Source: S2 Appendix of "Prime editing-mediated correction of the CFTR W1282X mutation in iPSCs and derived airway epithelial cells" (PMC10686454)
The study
The authors made induced pluripotent stem cells (iPSCs) from a cystic fibrosis patient homozygous for the nonsense CFTR mutation W1282X, tested prime editing of the mutation, and differentiated the cells into airway epithelium and lung organoids to test the function of CFTR, a chloride/bicarbonate channel.

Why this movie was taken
It is the forskolin-induced swelling (FIS) assay on lung organoids from the unedited W1282X iPSCs; a separate movie shows organoids from edited iPSCs. Organoids were seeded at about 25 per well on a glass-bottom slide and given 10 µM forskolin, used to stimulate CFTR, just before imaging. One well is shown in a single greyscale panel that appears to be bright field. The organoids were also pre-incubated with the nuclear dye NucBlu and imaged in a DAPI channel, which is not evident in the frames shown. Images were taken every 20 min for 8 h (25 frames); the printed clock runs from 0:00 to 8:00 (h:min). Scale bar 1000 µm.

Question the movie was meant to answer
Does the size of W1282X organoids change over 8 h after forskolin, and if so, how?

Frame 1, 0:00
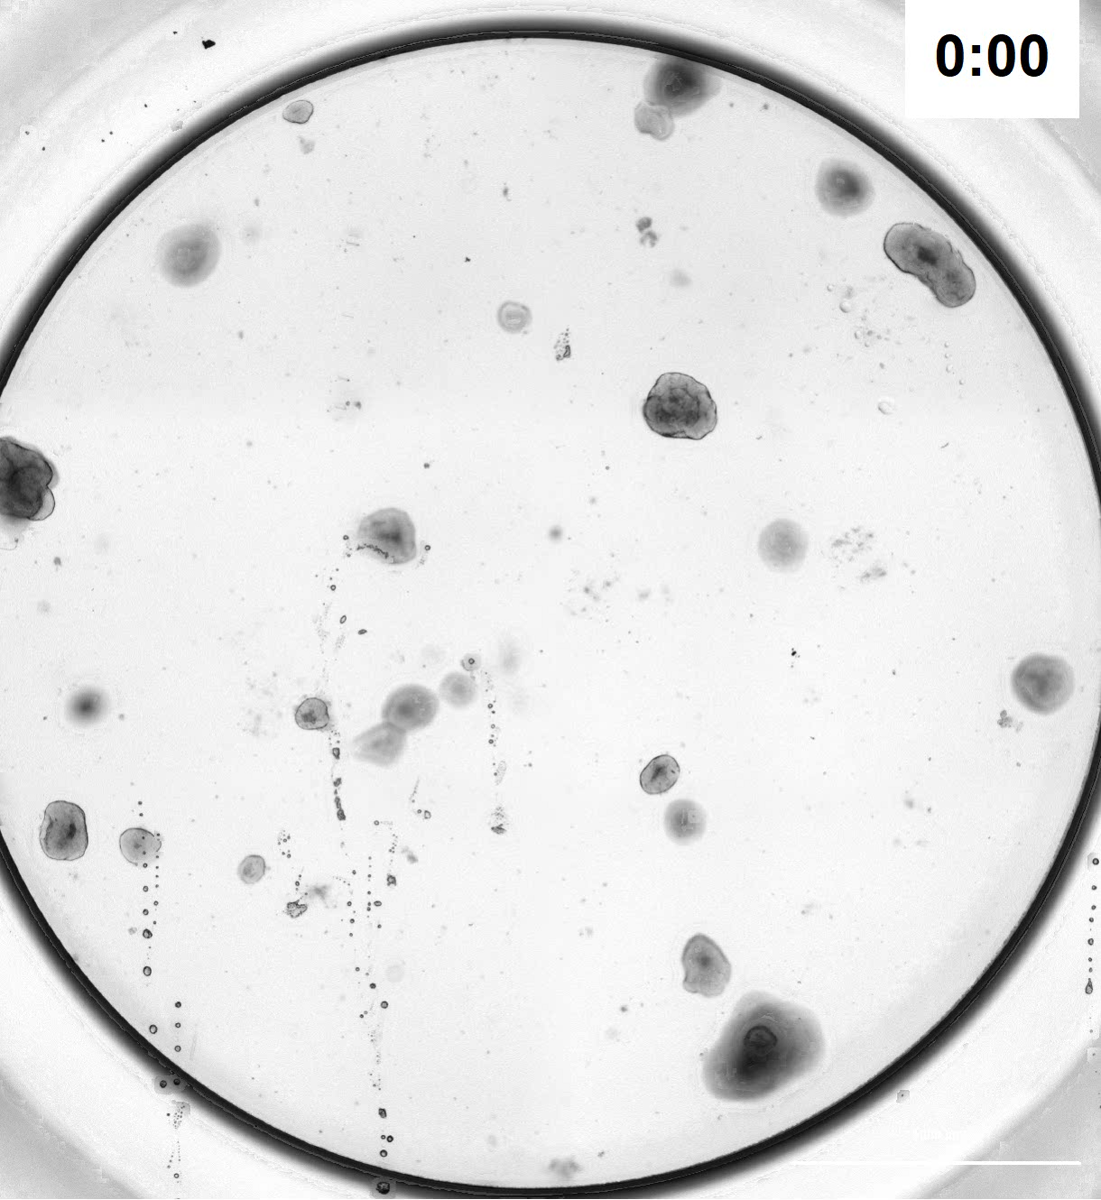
Each organoid in this well is an epithelium grown from the patient's iPSCs, ideally wrapped around a closed, fluid-filled lumen with its apical membrane facing inward. In such epithelia, forskolin activates adenylyl cyclase, cAMP rises, and protein kinase A phosphorylates CFTR's regulatory domain. With ATP bound, the channel opens and chloride and bicarbonate leave apically, while basolateral NKCC1 helps replace the chloride. Sodium follows, largely between cells, and water follows by osmosis, so the lumen inflates. Swelling therefore reports CFTR-dependent secretion, provided the epithelium is sealed and can stretch.

W1282X places a stop codon within the second nucleotide-binding domain. From other work, nonsense-mediated decay removes much of the transcript, and the little truncated protein made gates poorly. With both alleles affected, the assay asks whether any cAMP-driven secretion remains.

Forskolin has only just been added, so this is the baseline. Roughly two dozen organoids range from about 100 to 400 µm across. Several are compact and dark with lobed or folded contours, suggesting thick or infolded tissue rather than inflated cysts; paler, rounder ones may hold more fluid. Many lie out of focus, so their edges are poor guides to size, and neither lumen volume nor polarity can be confirmed here.

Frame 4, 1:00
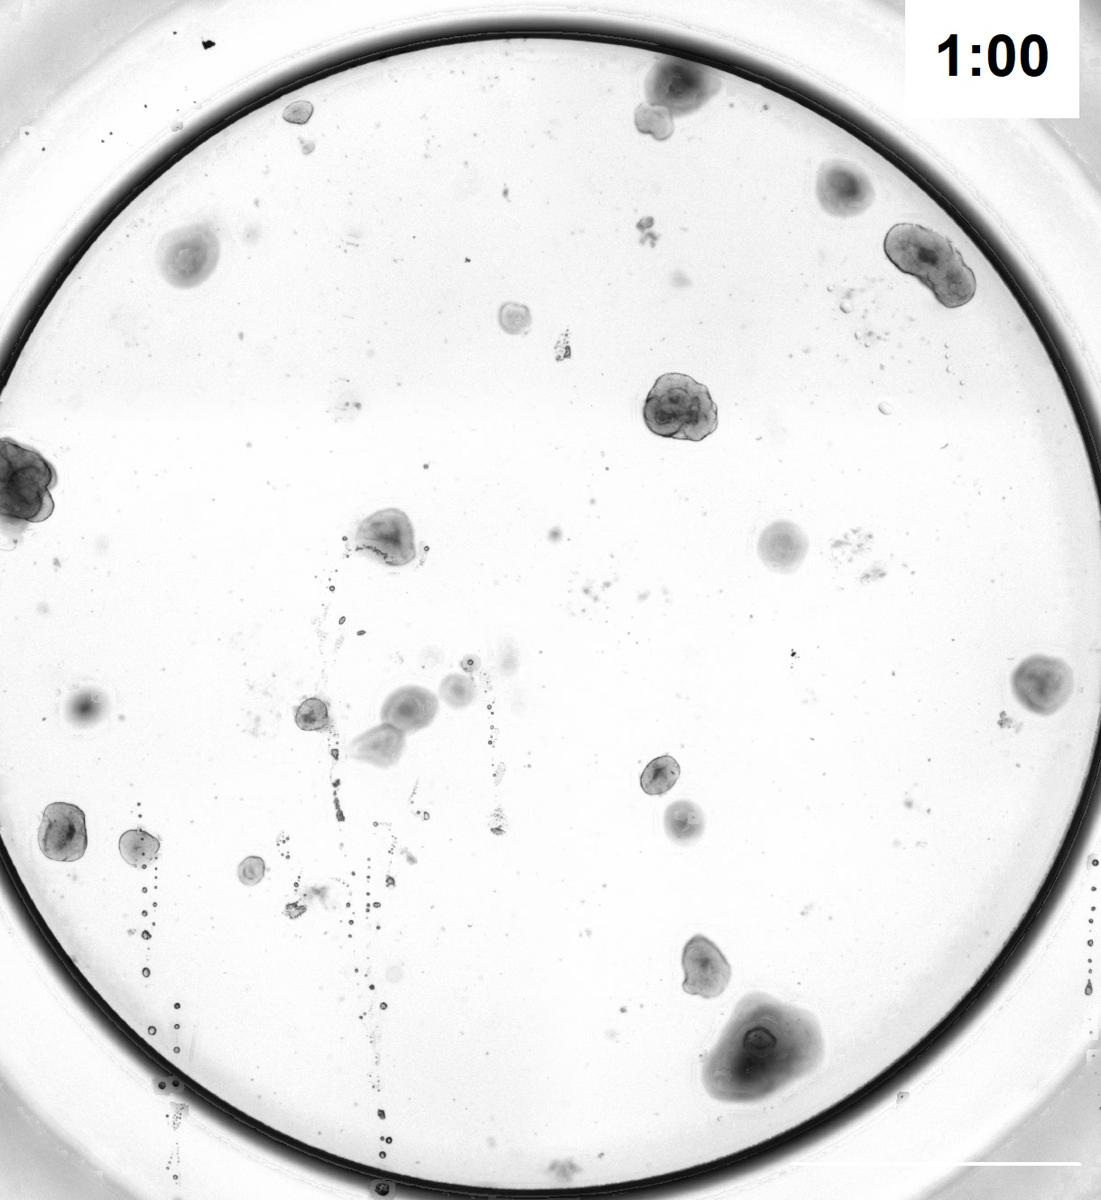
The organoids have not inflated measurably in the first hour after forskolin. Sharply outlined ones, such as the bean-shaped organoid near the well edge and the small oval ones, keep the same contours to within about the precision of the image, and no new clear lumen opens in them. Forskolin is small and membrane-permeant, so cAMP has probably already risen. In CFTR-competent intestinal organoids, swelling is often plain by this time, though lung organoids can respond more slowly. The result fits too little working CFTR to drive chloride and water into the lumen, but leaky, stiff or lumen-poor organoids would also fail to swell, and this well cannot separate these causes.

The lobed organoid near the centre shows sharper internal folds and paler patches, with almost the same overall outline. Its epithelium may be rearranging or shifting a little fluid between folds, but a slight focus change could do the same. The general paling of the well is illumination, not thinning tissue.

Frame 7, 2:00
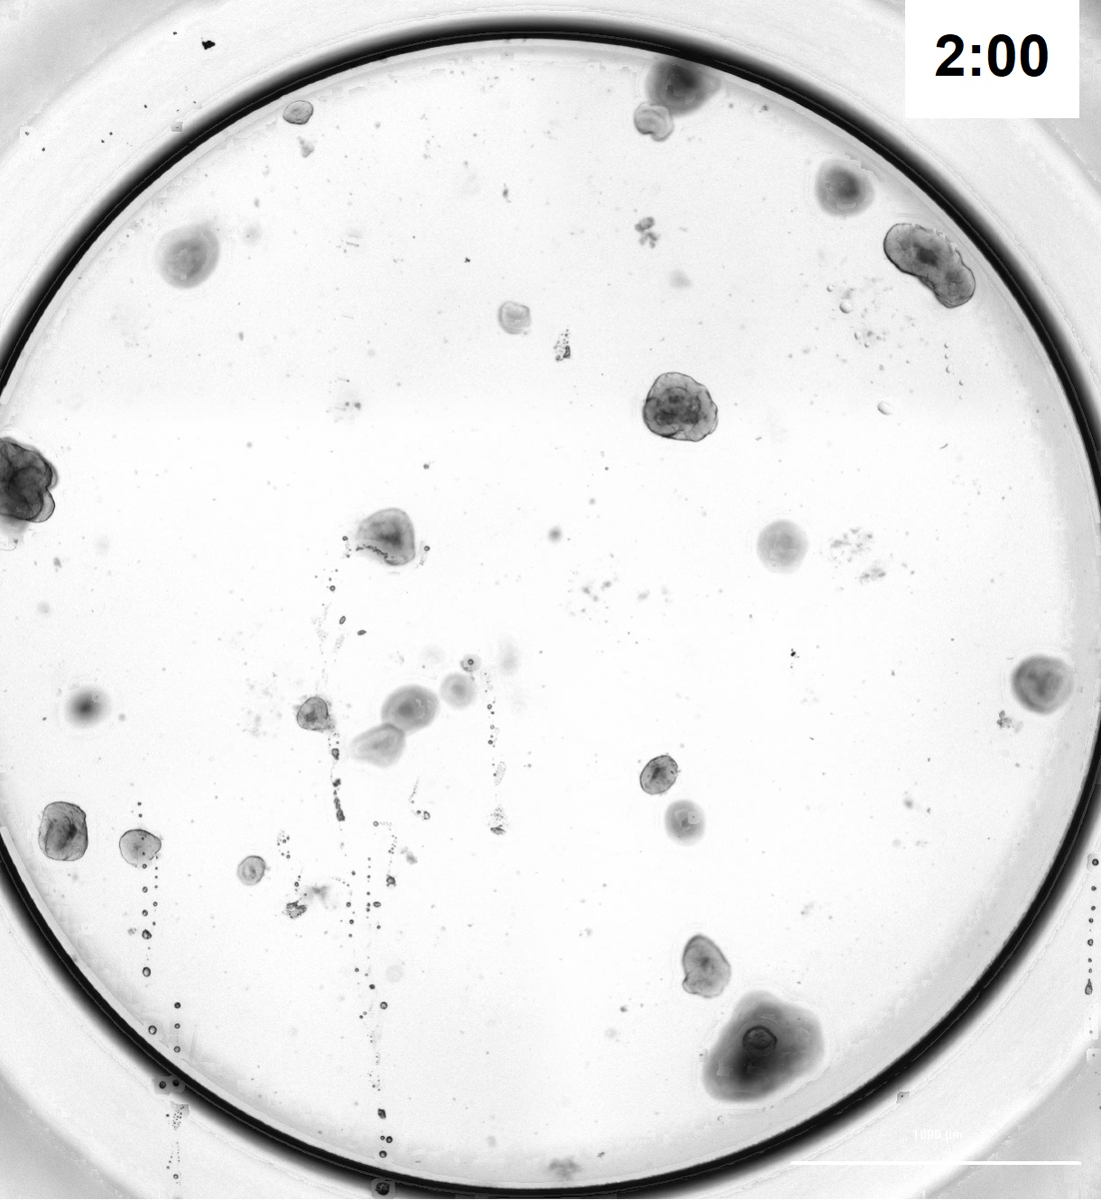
The organoids still show no net swelling two hours after forskolin. The bean-shaped organoid and the ovoid ones keep nearly the same length and width, and the pale round ones do not expand, so fluid entry is not detectably outpacing absorption or leak. A strong but merely delayed CFTR response becomes a little less likely, though slow secretion could still emerge.

The epithelium is not completely static. In the lobed central organoid, the folds and dark core are redistributed within an almost unchanged footprint, and a few small organoids become slightly more angular or flattened. These are probably cell rearrangement, contraction or slight rotation, since lumen filling should instead round and enlarge them. A focus change could explain part of it. The broken-looking edge of the bean-shaped organoid facing the wall was already present when forskolin was added and comes from blocky image merging, so it is not evidence of epithelial breakdown.

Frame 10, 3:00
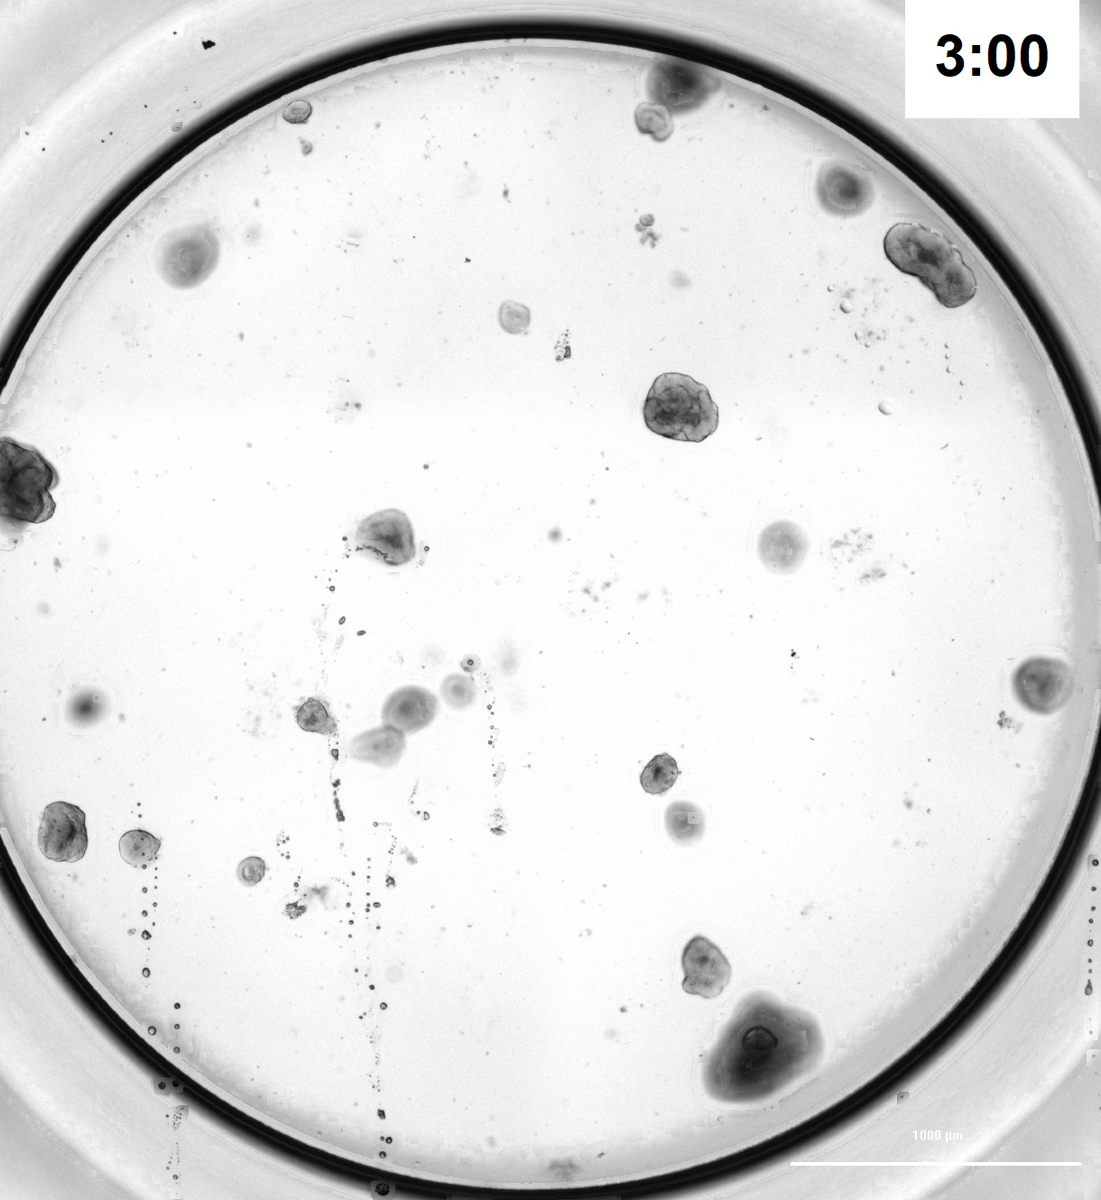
The organoids remain unswollen three hours after forskolin, so any chloride and water secretion is still too small, or too well balanced by absorption and leak, to stretch the epithelium. The sharply outlined bean-shaped, central and oval organoids keep their dimensions to within a few percent. Because volume scales with the cube of diameter, a gain of roughly 10% could still go unseen, so this limits CFTR-driven secretion rather than showing that it is zero.

The epithelium continues to reorganise slowly within that fixed size. In the lobed central organoid the dark core becomes more diffuse and the outline slightly smoother, and the bean-shaped organoid's dark interior also changes pattern. Neither opens a clear, growing lumen. Cells are probably shifting or folds relaxing, though slight rotation or focus drift could contribute.

Three small organoids show the first faint surface changes. The oval one near the touching pair gains a thin fringe and a tail of cells, the one near the well wall carries a single bleb, and the small dark oval develops a slight bump on its rim. A few cells are probably blebbing or leaving the epithelium there. No organoid visibly collapses or breaks up, so gross disintegration does not explain the lack of swelling, but this does not prove the epithelium is sealed.

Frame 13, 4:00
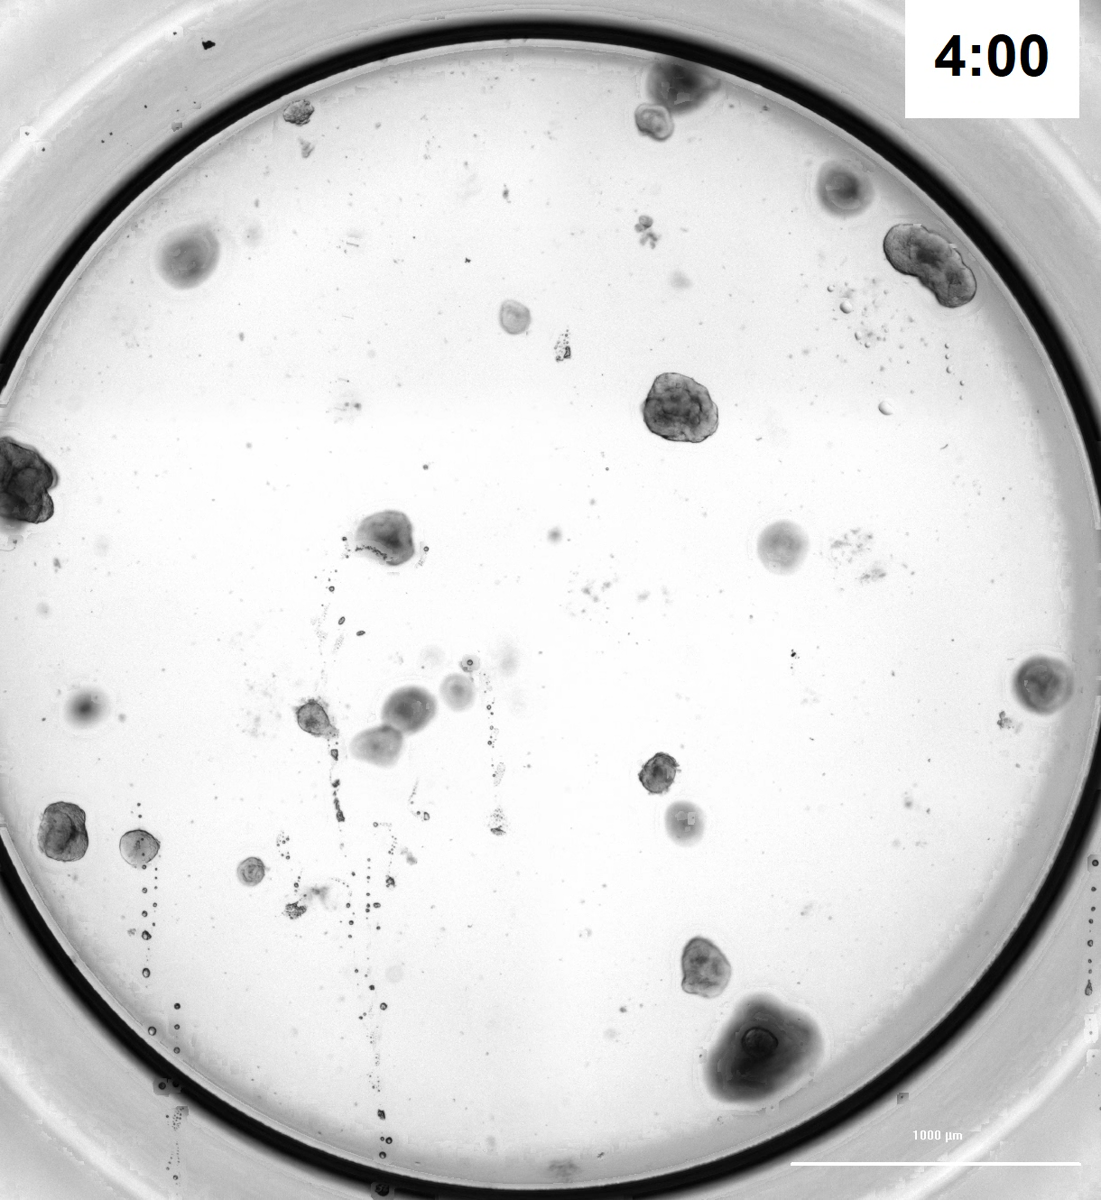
Most organoids still do not swell halfway through the assay. The bean-shaped and lobed central organoids nearly keep their dimensions, and the pale round ones show no expansion, so even sustained cAMP stimulation is not producing enough net fluid secretion to stretch these epithelia. This makes a merely slow CFTR response less likely, but still cannot separate channel loss from a leaky or stiff wall.

Three small organoids do change. One about 120 µm long, near the well wall and apart from the others, turns from a smooth oval into a knobbly cluster, mostly toward the end of the hour, while its footprint hardly alters. The small dark oval organoid in the lower half of the well also becomes rougher-edged without enlarging. The oval one beside the touching pair now wears a distinct fringe of small rounded bodies around a core that is still smoothly outlined. Their outer cells have probably rounded up and begun to bleb, be extruded or die, though rotation could add to the change. All three run opposite to the smoothing expected from lumen filling, so an intact epithelium can no longer be assumed for every organoid.

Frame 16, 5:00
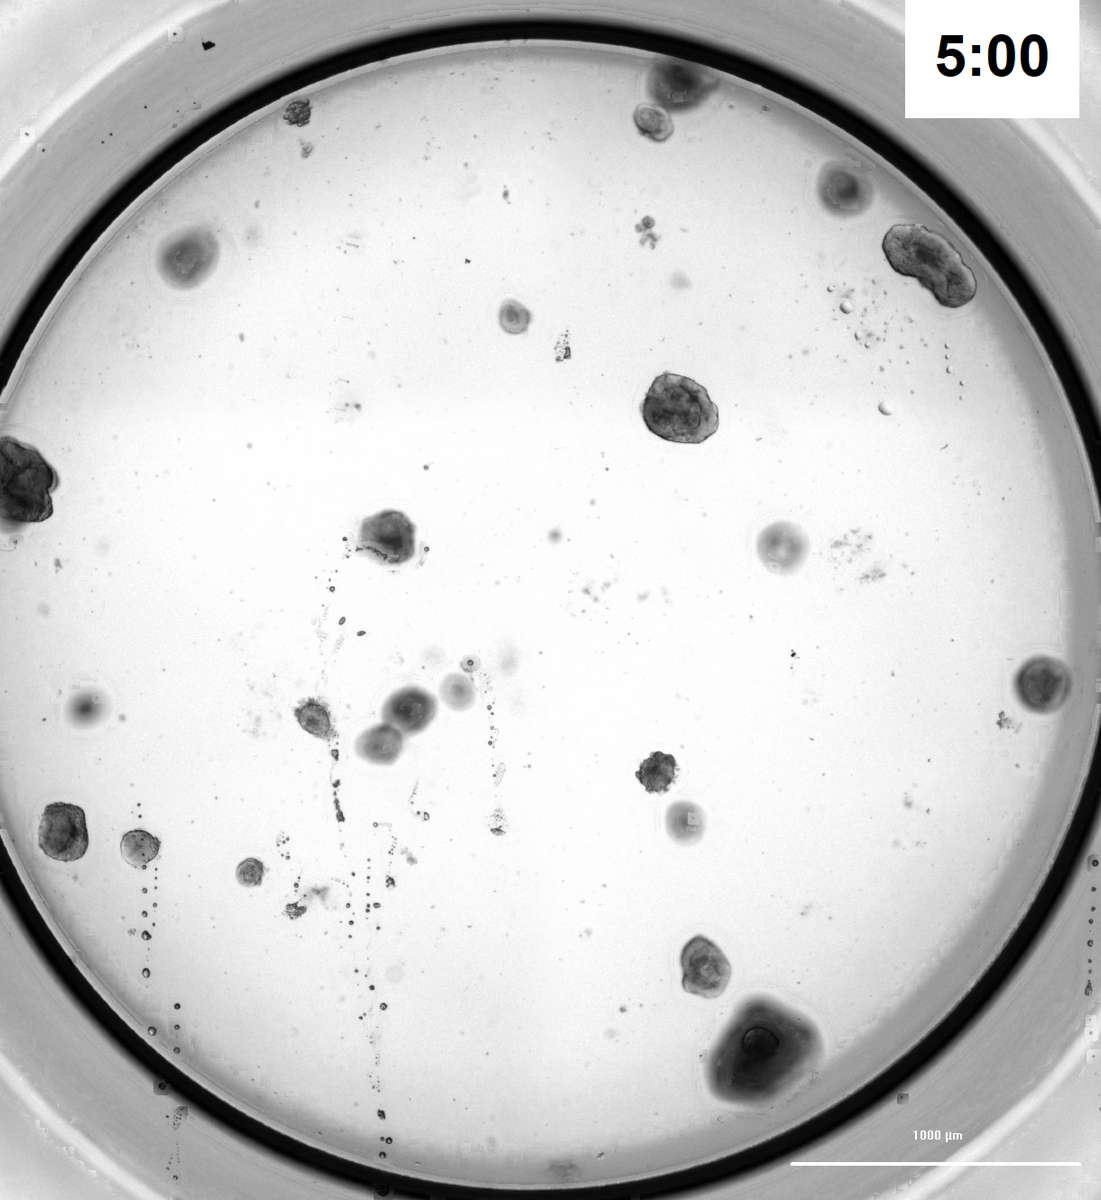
The organoids still do not swell five hours after forskolin, and several now become denser. The small pale round organoid above the centre darkens and gains a thick-looking wall around a dense core, the paler member of the touching pair becomes shorter, rounder and denser, and the mid-sized organoid above that pair draws in its pale flank. Some other pale organoids and loose particles barely darken, so illumination alone does not explain this. Their footprints shrink by only a few percent, so tissue is probably contracting or thickening, perhaps with a little lumen fluid lost; rotation could add to the effect.

The small dark oval organoid continues roughening, and rounded cells or blebs now stud its rim. The one near the wall loses its smooth outline altogether and becomes a clump of rounded lumps, without getting smaller overall, and the fringe on the oval organoid beside the pair thickens. This favours cell extrusion or early death in these small organoids, but no death marker is visible. The lobed central organoid keeps nearly the same size while the paler rim stands out more around its darkening core, so its tissue rearranges without inflating. Declining health in some organoids now complicates attributing the missing swelling to CFTR alone.

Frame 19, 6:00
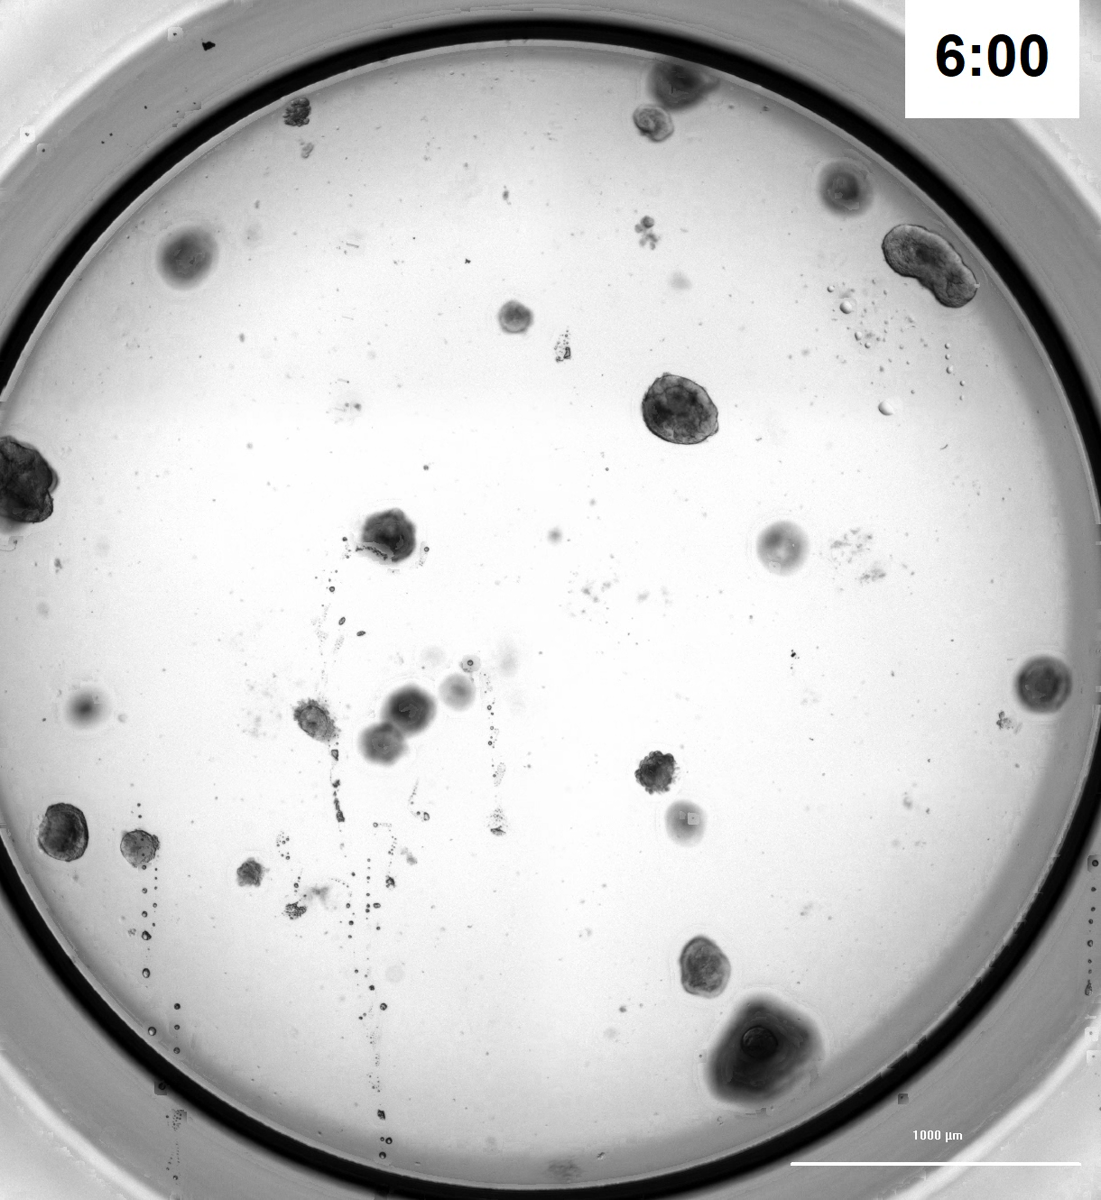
The organoids still show no secretory swelling at six hours, while surface roughening spreads to more of the small ones. In the lower part of the well near the wall, a pale, round organoid about 150 µm across darkens and grows blebs on its rim with little change in footprint. Its smaller neighbour, about 100 µm, goes further: its round outline gives way to a denser, knobbly cluster, mostly in the second half of the hour. The oval organoid beside the touching pair, already fringed, broadens its collar of rounded cells or blebs. These epithelia are probably extruding cells or entering early death, and the smallest may also be contracting as its lumen empties, though viability is not shown.

The small round organoid above the centre and the paler member of the pair continue to darken, consistent with denser tissue. The large lobed central and bean-shaped organoids nearly keep their size while their outlines smooth, although a few small blebs or shed cells cling to the central one's surface. These larger epithelia hold together, so their lack of inflation still fits insufficient CFTR-driven secretion, but roughening of the small ones could reflect leak or declining health rather than the channel defect itself.

